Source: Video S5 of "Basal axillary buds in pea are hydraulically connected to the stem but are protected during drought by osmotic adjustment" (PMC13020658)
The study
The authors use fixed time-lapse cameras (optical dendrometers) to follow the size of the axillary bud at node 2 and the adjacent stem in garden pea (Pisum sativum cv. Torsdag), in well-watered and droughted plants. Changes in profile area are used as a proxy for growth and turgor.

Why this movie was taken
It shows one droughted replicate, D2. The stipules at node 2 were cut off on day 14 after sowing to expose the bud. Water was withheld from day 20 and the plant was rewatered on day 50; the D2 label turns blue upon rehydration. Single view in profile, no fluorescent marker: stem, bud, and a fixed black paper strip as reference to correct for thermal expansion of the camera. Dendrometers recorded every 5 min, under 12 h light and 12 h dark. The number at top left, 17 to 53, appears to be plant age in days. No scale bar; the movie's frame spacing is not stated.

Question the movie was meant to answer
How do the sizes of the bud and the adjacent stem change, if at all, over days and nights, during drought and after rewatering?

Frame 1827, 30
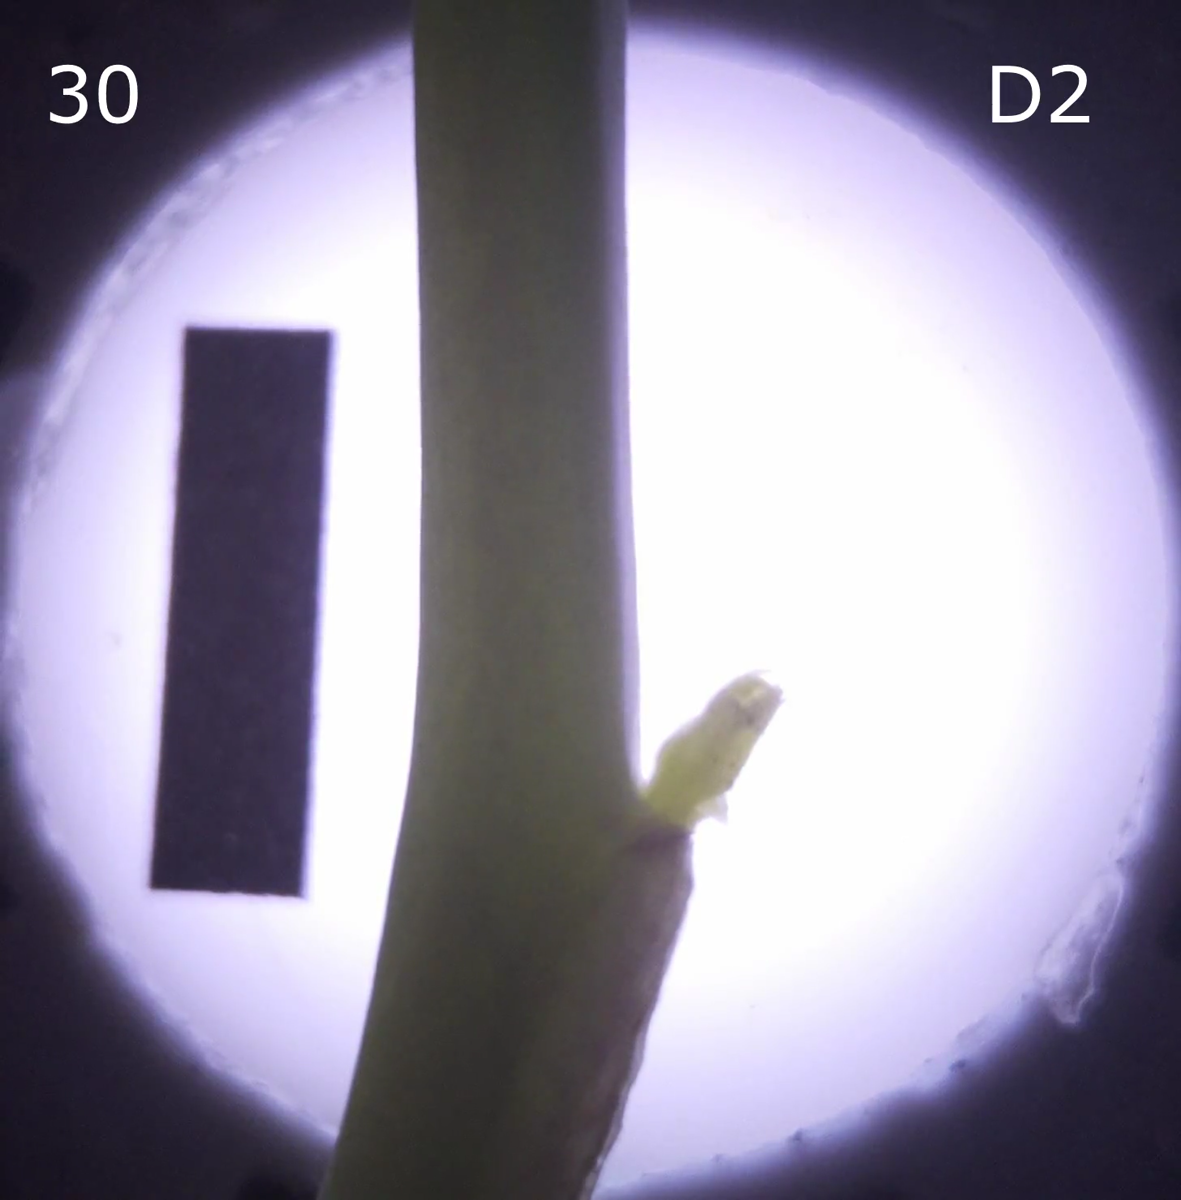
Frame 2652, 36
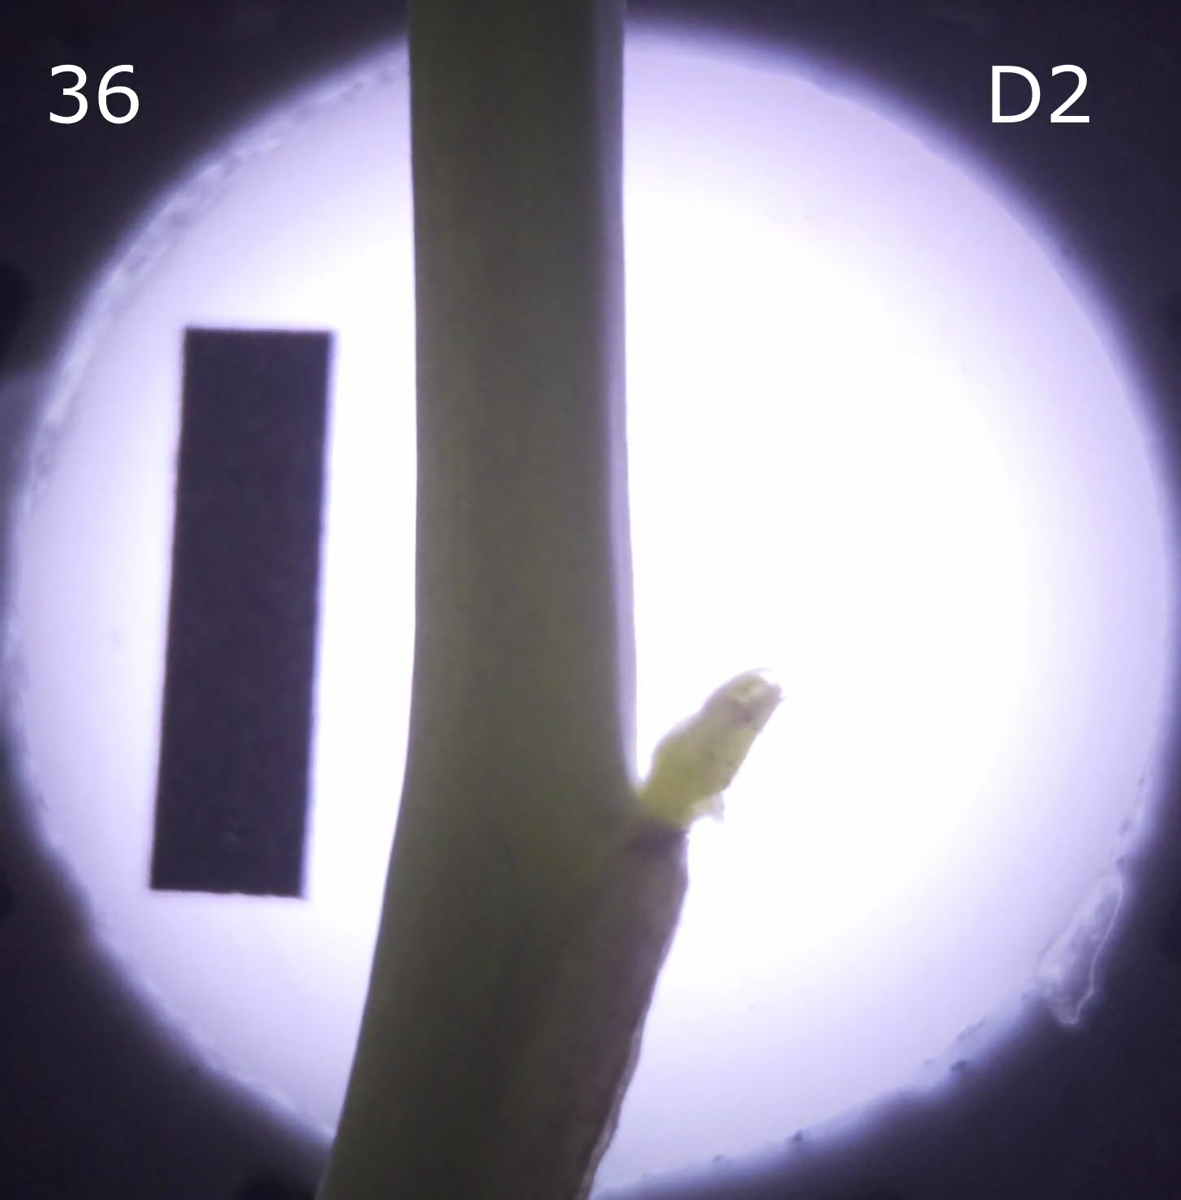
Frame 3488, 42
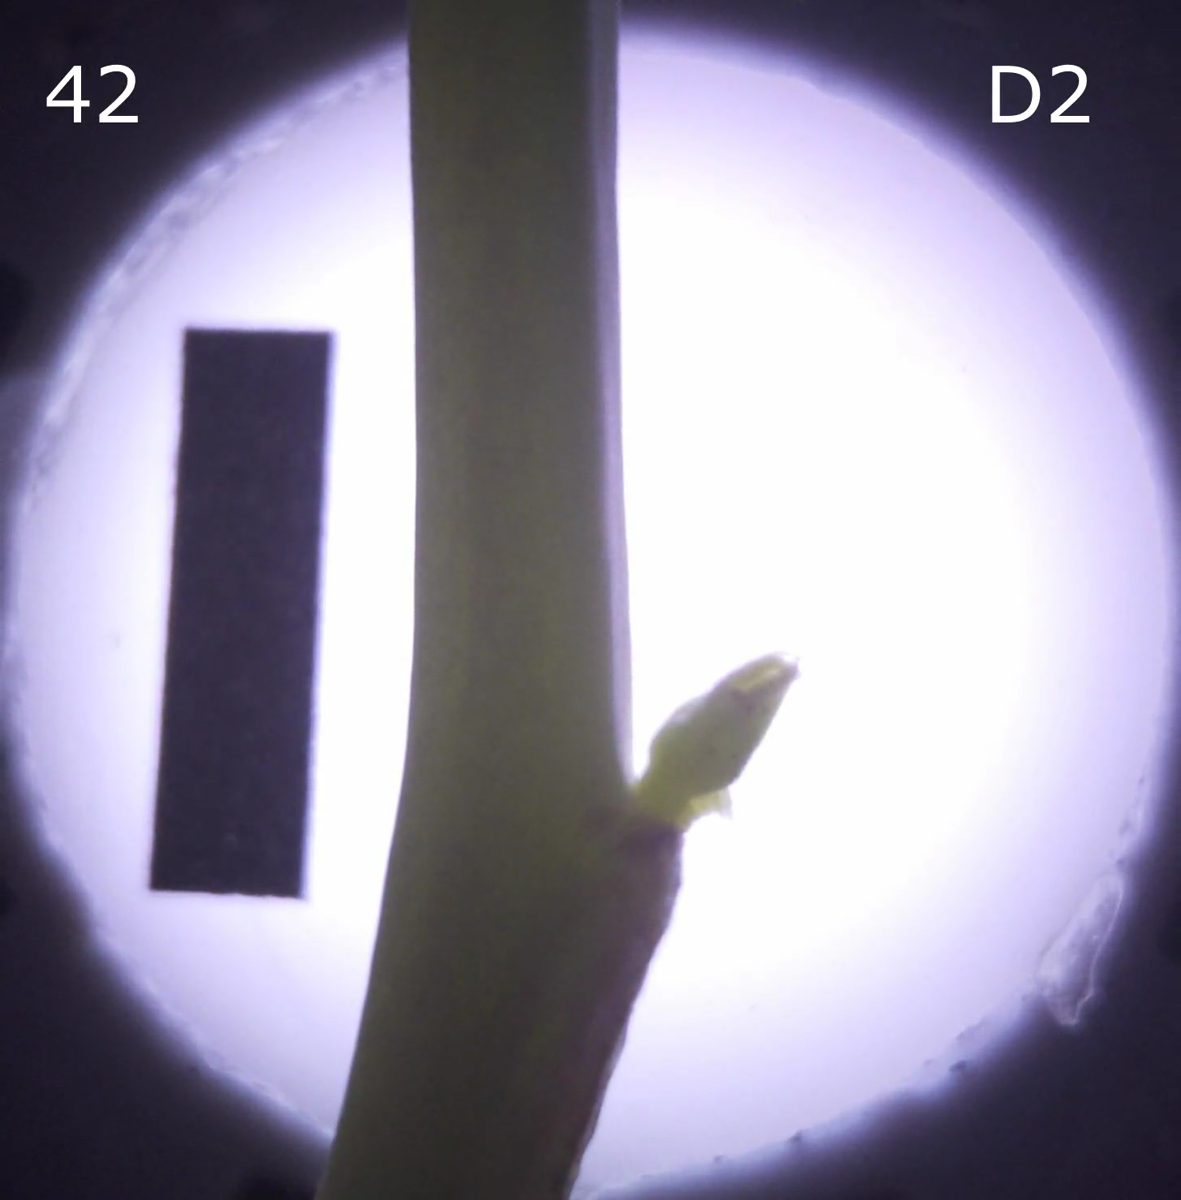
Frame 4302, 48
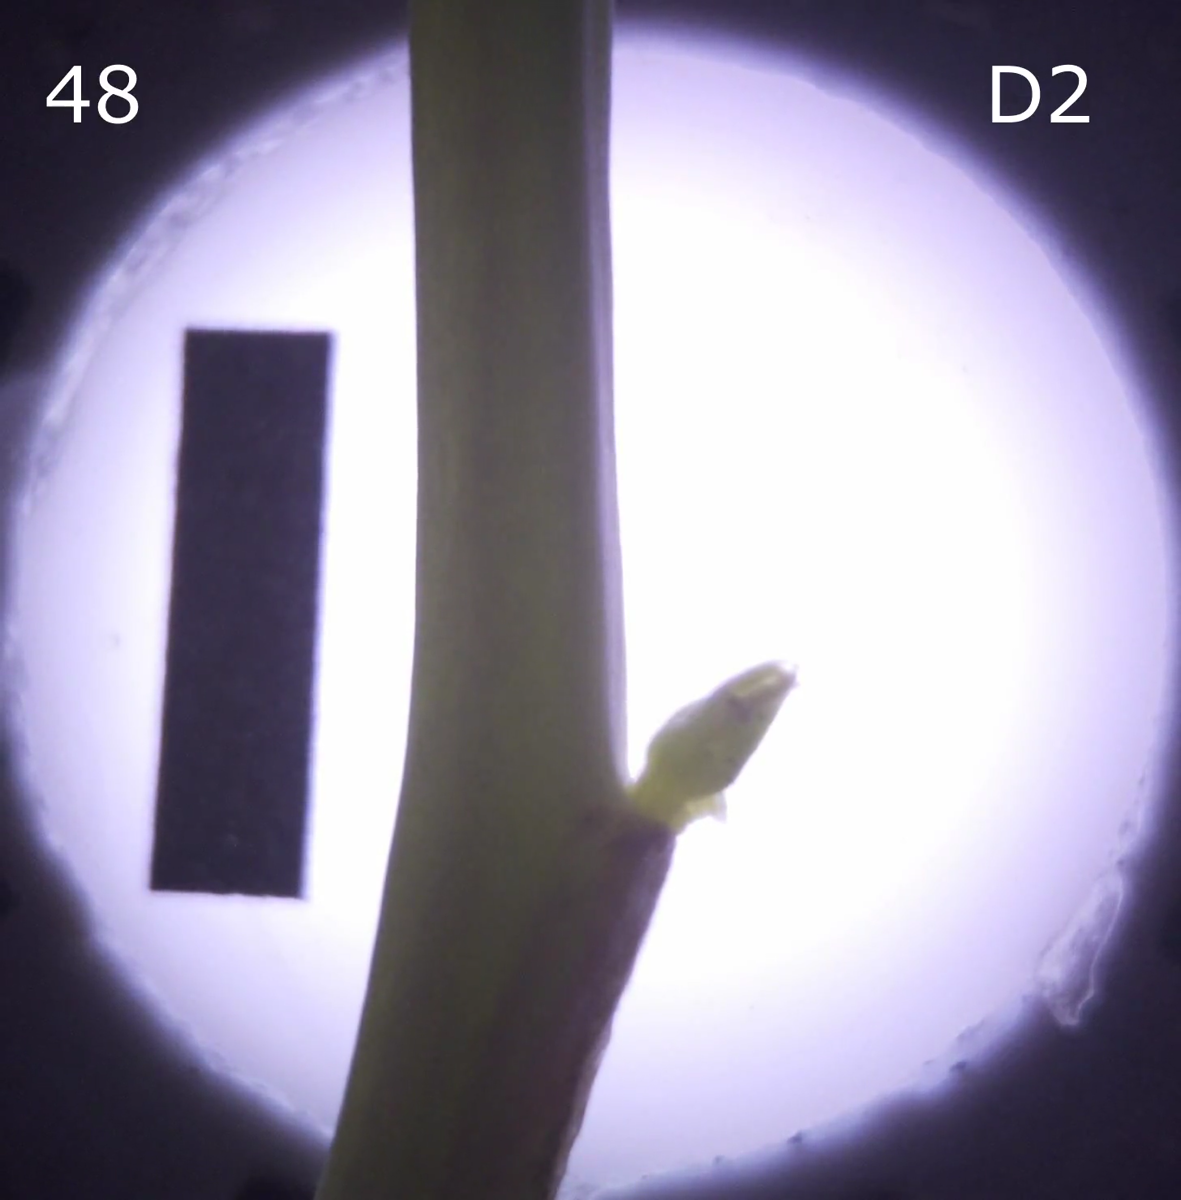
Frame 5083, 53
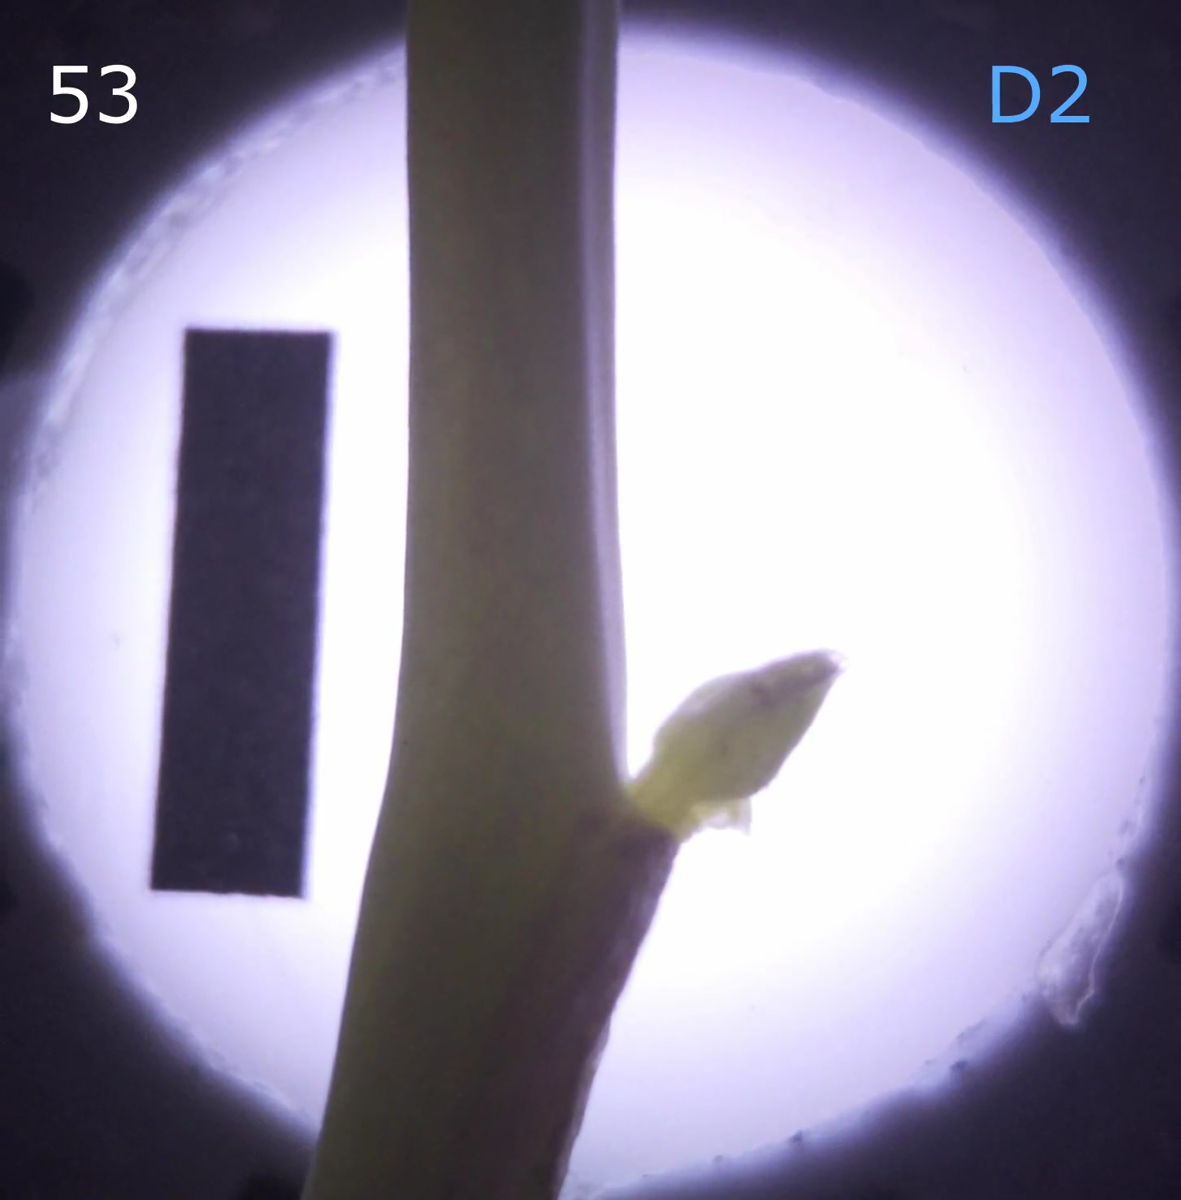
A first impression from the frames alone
Bud growth is confined to the dark during drought but runs through light and dark after rewatering. Frames show, as measured in the notes: drought growth came in nightly steps of up to 8% of bud area with standstill in the light, whereas after watering on day 50 the bud enlarged through light and dark for nearly two days. Inference: the night gate in drought is probably hydraulic (stem tension eases in the dark) rather than a fixed circadian or light gate, since the same bud grows in the light once water is supplied.

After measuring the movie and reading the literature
Drought bud growth is not confined to night
In one droughted pea plant about seven tenths of the bud's extra growth came at night, but four other droughted plants did not clearly share this, and after watering all five buds grew both day and night.

First, what is missing. The hydraulic explanation needs transpiration suppressed in the light, extended darkness, or water potential measured through the day. None of these can be done from the movies, so cause is untested.

A dormant pea bud can enlarge irreversibly, but it also swells by night and shrinks by day with the stem. Was D2's growth really confined to the dark in drought, or are two processes read as one?

What is seen in D2: over five rule-chosen growth days the bud gained 6.0% per dark period and 0.1% per light period. After removal of its pre-growth swing, 4.0% and 1.5% remain, a dark share of 0.73 (0.59-0.83), stable at 0.68-0.76 across light/dark cuts, base lines and strip correction. Night weighting in D2 is therefore real. Confinement is not: the zero light net combines a contraction at lights-on with later expansion, and when the swing is scaled to the stem's, more growth remains in the light (4.8%) than in the dark (2.6%). That scaling may over-correct, because the bud-to-stem coefficient fell during growth.

In the other droughted plants, dark-dominated growth was clear in 0 of 4 (D1 0.09, D3 0.45, D4 0.54, D5 0.38). Against my reading, D4 becomes dark-dominated if the cuts are moved an hour earlier, D1's second burst is night-weighted, and D5 is too noisy to decide. Well-watered W4 gave 0.24, also imprecise.

After watering, the bud grew in both light and dark on days 50-51 in 5 of 5 droughted plants; D2 gained 9.5% in the light of day 50, then 8.6% dark and 11.1% light. Its light growth stopped again on day 52, still rewatered.

The simplest account is slow growth riding on a reversible swing, with fast growth hiding the swing. I put this at 65%, and a true night gate in D2 at 25%. A fixed light or clock gate is unlikely, since the same buds grow in the light once watered; the first reader was right on that point. Stem tension as driver is inferred.

The source paper plots these traces with night shading (Fig. 1b), gives daily means (Fig. 2) and reports synchronous swings, bursts and immediate growth on rewatering, without a light/dark partition. Night-weighted growth through relief of daytime turgor loss is known in tree stems (PMC8457160), and hydraulic daytime depression in leaves (PMC3842905). What remains is an ordinary case in one plant, in a single experiment, whose title claims too much.

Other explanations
1. Hydraulic night gate in drought, at least in D2 (about 25%). For: D2 dark share 0.68-0.76 on all cuts; release into the light on watering; D1's second burst and D4 with early cuts. Against: 0 of 4 other droughted plants with 8/20 h cuts; net light gain above 1% in 5 of 8 D1 and 3 of 4 D3 growth days; in 5 of 5 plants the bud expands at 12-15 h (+0.17 to +0.62 %/h) while the stem is flat or shrinking (+0.01 to -0.16 %/h), although part of this is also in the baseline, notably D5.

2. Fixed light or circadian gate (under 5%). Against: growth in light after watering in 5 of 5, and in light during drought in D1 and D3.

3. Artefact of sway, camera heating or threshold (under 5% for D2's night weighting). Camera heating enlarges the image by about 1% linearly by day; the weighting survives without correction (0.70-0.71) and with both base lines. Against this confidence: the length-based measure did not reproduce it (dark 0.6, light 5.6% per day in growth); it failed elsewhere and was not used. Tilt of the bud out of plane was not measured.

4. Shared glasshouse conditions deciding when bursts occur (contributor, untested). Bursts near days 24-25 and 37-38 fall together in several plants; no weather record was available.

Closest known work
PMC13020658 (source; opened): same movies; traces, synchrony and immediate growth on rewatering shown; does not split bud growth by light and dark.

PMC8457160 'Why trees grow at night' (opened, passages): nearest principle. Tree stems grow mainly at night because daytime water loss lowers turgor, also in moderately dry soil at low VPD. Differs: tree stems, no rewatering.

PMC3842905 (opened, passages): Arabidopsis leaf growth by day and night under moderate water deficit, with daytime depression attributed to hydraulics. Differs: leaves.

PMC6849533 (abstract only): separating irreversible stem growth from reversible water change, with irrigation. Not opened.

What is left as new: only the light/dark partition for pea axillary buds and its failure to generalise across plants. Searches 28-31, 34, 35 found no such partition in the open-access subset.

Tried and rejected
Fixed-threshold stem edges gave an odd stem phase on days 47-49 that was not seen with a soft threshold; not reported as a finding. Bud length was nearly flat in D4 and disagreed with area in D2; not used. First registration runs crashed; rerun with clamped shifts. Registration drifts by up to 28 px vertically in D4, hence the second base line. D5's strip width is in antiphase, so a check uses strip length; its intervals stay wide. D3's strip is obscured late, so width was capped. My first version gave D2's nocturnal excess as 77-91%; with rule-chosen days and swept cuts it is 68-76%, and that replaces it. It also said D1 and D2 alone grew at midday against the stem; a check shows all five.

